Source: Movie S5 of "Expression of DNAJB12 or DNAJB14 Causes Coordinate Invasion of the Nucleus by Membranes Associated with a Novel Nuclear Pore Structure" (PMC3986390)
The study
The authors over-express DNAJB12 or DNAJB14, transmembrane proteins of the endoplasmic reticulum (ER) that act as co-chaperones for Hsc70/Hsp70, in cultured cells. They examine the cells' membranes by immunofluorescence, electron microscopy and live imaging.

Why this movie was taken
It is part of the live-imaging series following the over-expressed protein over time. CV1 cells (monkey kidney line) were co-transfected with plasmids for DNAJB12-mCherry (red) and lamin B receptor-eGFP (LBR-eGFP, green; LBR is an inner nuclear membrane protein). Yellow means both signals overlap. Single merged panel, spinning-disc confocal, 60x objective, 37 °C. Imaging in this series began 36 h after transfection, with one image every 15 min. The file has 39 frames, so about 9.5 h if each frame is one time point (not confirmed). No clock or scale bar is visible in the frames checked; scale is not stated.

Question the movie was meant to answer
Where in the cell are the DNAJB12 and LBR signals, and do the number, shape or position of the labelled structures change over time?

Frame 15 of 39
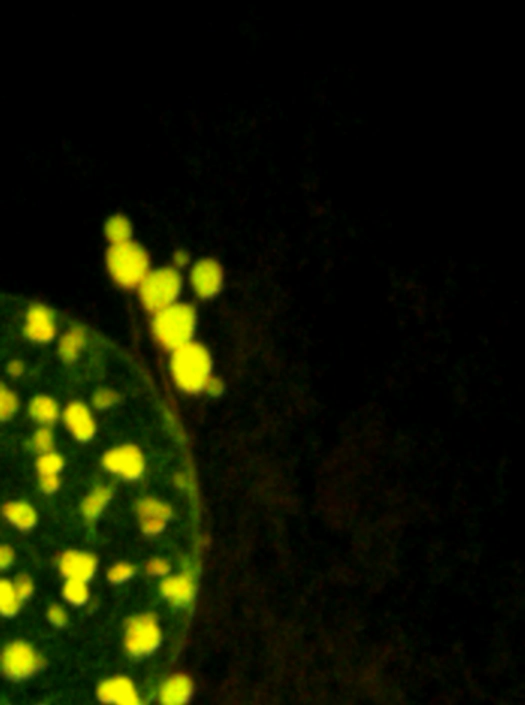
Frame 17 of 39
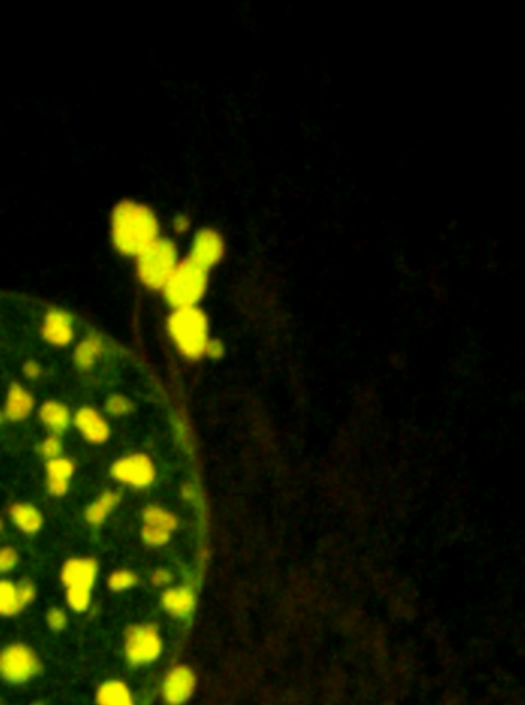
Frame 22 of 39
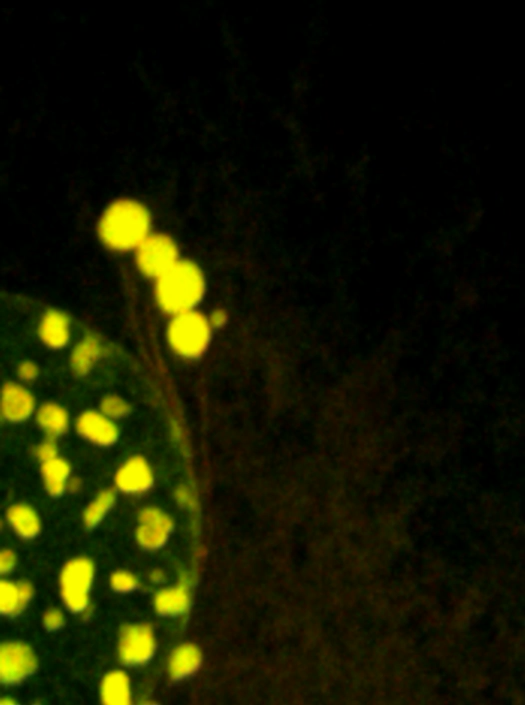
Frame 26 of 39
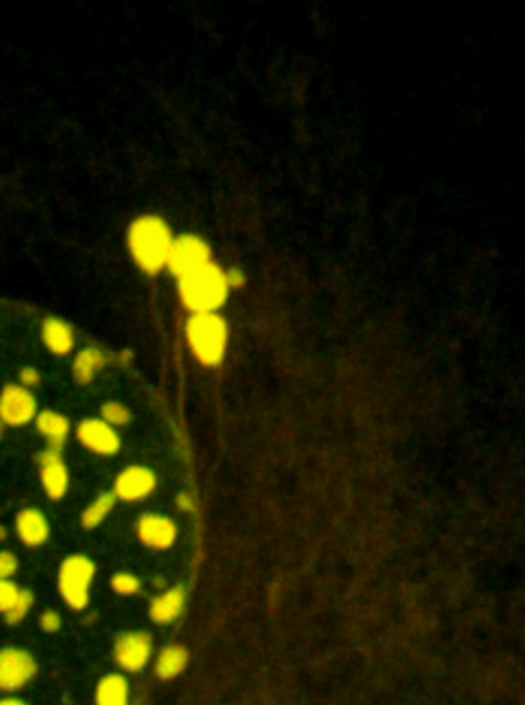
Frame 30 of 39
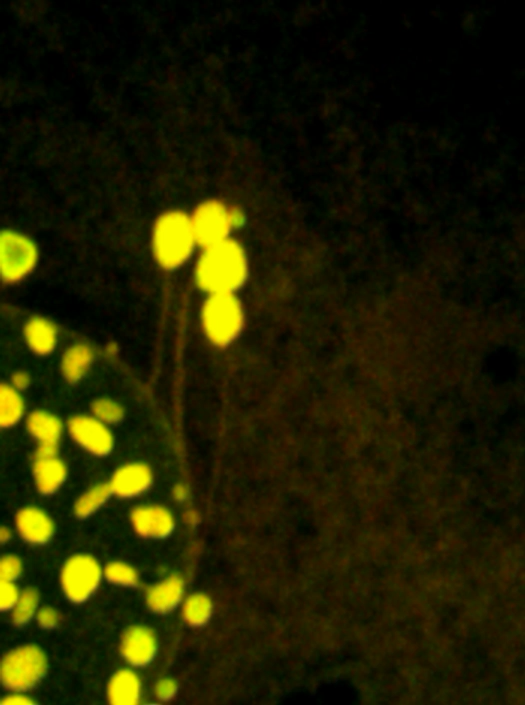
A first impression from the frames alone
A chain of dense DNAJB12/LBR bodies leaves the nucleus but stays joined to its rim by several long, persistent membrane threads. Seen: two to three thin threads, richer in DNAJB12 relative to LBR than the nuclear interior, run from the nuclear rim to particular chain members. They persist from about frame 15 to frame 39 while the chain lifts off, swings, folds and reopens. Known: ER tubules are continuous with the outer nuclear membrane, and LBR is normally held at the inner nuclear membrane. Inference: an inner-membrane protein is leaving the nuclear surface in packed membrane that stays continuous with the envelope, so the bodies may be an outward counterpart of the intranuclear ones. The background does not predict this. A single plane cannot prove continuity.

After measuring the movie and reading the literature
Nuclear membrane balloons stay tied by strings
In one monkey cell overloaded with the ER protein DNAJB12, round membrane bodies move off the nuclear surface while two or three thin strings keep linking them to it for hours, which the authors themselves already describe as "balloons on strings".

The tests that would prove the reader's interpretation, membrane continuity and export of LBR from the inner membrane, cannot be run on these movies. What can be checked is the picture, and the picture is right. It is also already published.

In this one CV1 cell, round bodies labelled by DNAJB12-mCherry and LBR-eGFP sit outside the nuclear rim at frame 1. They cluster, line up and lift away, and a clear gap is open by about frame 15. Two or three thin threads then cross from rim to bodies and remain to frame 39 while the group swings and opens. Of 22 hand-picked traces, 21 stood above every shifted cytoplasmic path tried for them; one failed and one passed only just. Without picking threads, ridge crossings around the bodies were denser on the nuclear side in 23 of 25 frames, 75 against 37 in all; two frames went the other way.

Movie S4 adds the most useful evidence. There, one of about four or five blebs draws away, and its broad neck narrows to a single thread. That favours a drawn-out membrane neck over a tubule passing by. Movies S2 and S3, in HeLa-type cells, show no threads.

The threads are redder than the nuclear interior (ratio 1.2-2.2 against about 0.5), but the surrounding cytoplasm is 1.2-1.4, so the colour mostly says that they resemble ER. The bodies are saturated, so their colour cannot show where they came from. LBR diffuses through ER and outer membrane before it is retained, the paper's own EM shows cytoplasmic whorls (Fig 4G), and other ER-derived bodies are joined to ER strands. An origin on the outer membrane or ER therefore remains open: the bodies are already outside when this movie begins.

The source paper states the finding outright. Its Results describe balloon-like structures 'remaining tethered to the nucleus by long string-like structures' and cite this movie; its Discussion calls this rare; Figure 7B prints essentially the last frame, strings included.

What is left is one event: the foot of one of the three threads thickens into a cone and then a bright knob over frames 32-39. Its brightness dips at frame 34, focus changes nearby, and it was not seen again, so it carries little weight.

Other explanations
1) Whorled or organised smooth ER built on the outer membrane or ER, with ER strands attached, and no LBR exported from the inner membrane. For: thread colour is near that of cytoplasmic ER; the paper's EM shows cytoplasmic multi-lamellar whorls as well as nuclear ones (Fig 4G); OSER bodies elsewhere are joined to ER strands and may briefly leave the nuclear envelope; LBR passes through ER and outer membrane. Against: in S4 the thread forms from the neck of a bleb on the nucleus; the authors say the bodies form in the nucleus, but in this movie they are already outside at frame 1, so that step is not seen. About 40%; it concerns origin and is compatible with continuity. 2) ER tubules merely passing near the bodies. Against: nuclear-side excess in 23 of 25 frames, 21 of 22 traces above null, S4 neck-to-thread sequence. About 7%. 3) Cell edge, fold or projection. Against: discrete lines in both channels that move with the bodies. About 3%. 4) Label on cytoskeleton. No evidence for; about 3%.

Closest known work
PMC3986390 (source, opened): same movie, same observation, same tethering interpretation; what is left over is numbers and one string-foot event. PMC8430881 (opened in passages): plant HMGR-induced OSER bodies joined to ER strands, moving along them and briefly leaving the nuclear envelope; same kind of ER-linked body, but different protein and kingdom, and no inner nuclear membrane marker in the passages read. PMC5617974 (opened in passages): LBR reaches the inner membrane by diffusion and retention, which explains how it can be in outer structures; no tethered bodies. PMC3968126 (only the search summary seen): SV40-triggered DNAJB12/B14 foci. PMC2172868 (OSER) could not be opened.

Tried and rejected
Circle fit of the nucleus for rim-to-body gap: unstable after about frame 22, discarded. Horizontal transects: find the threads but also small false peaks in cytoplasm, replaced by path tracing. Automatic count of threads per frame: gives 1-6, includes bridges between bodies, so used only as a near/far comparison. Body R/G as evidence of origin: cores saturate. Thread colour as evidence of inner-membrane material: near that of cytoplasmic ER.

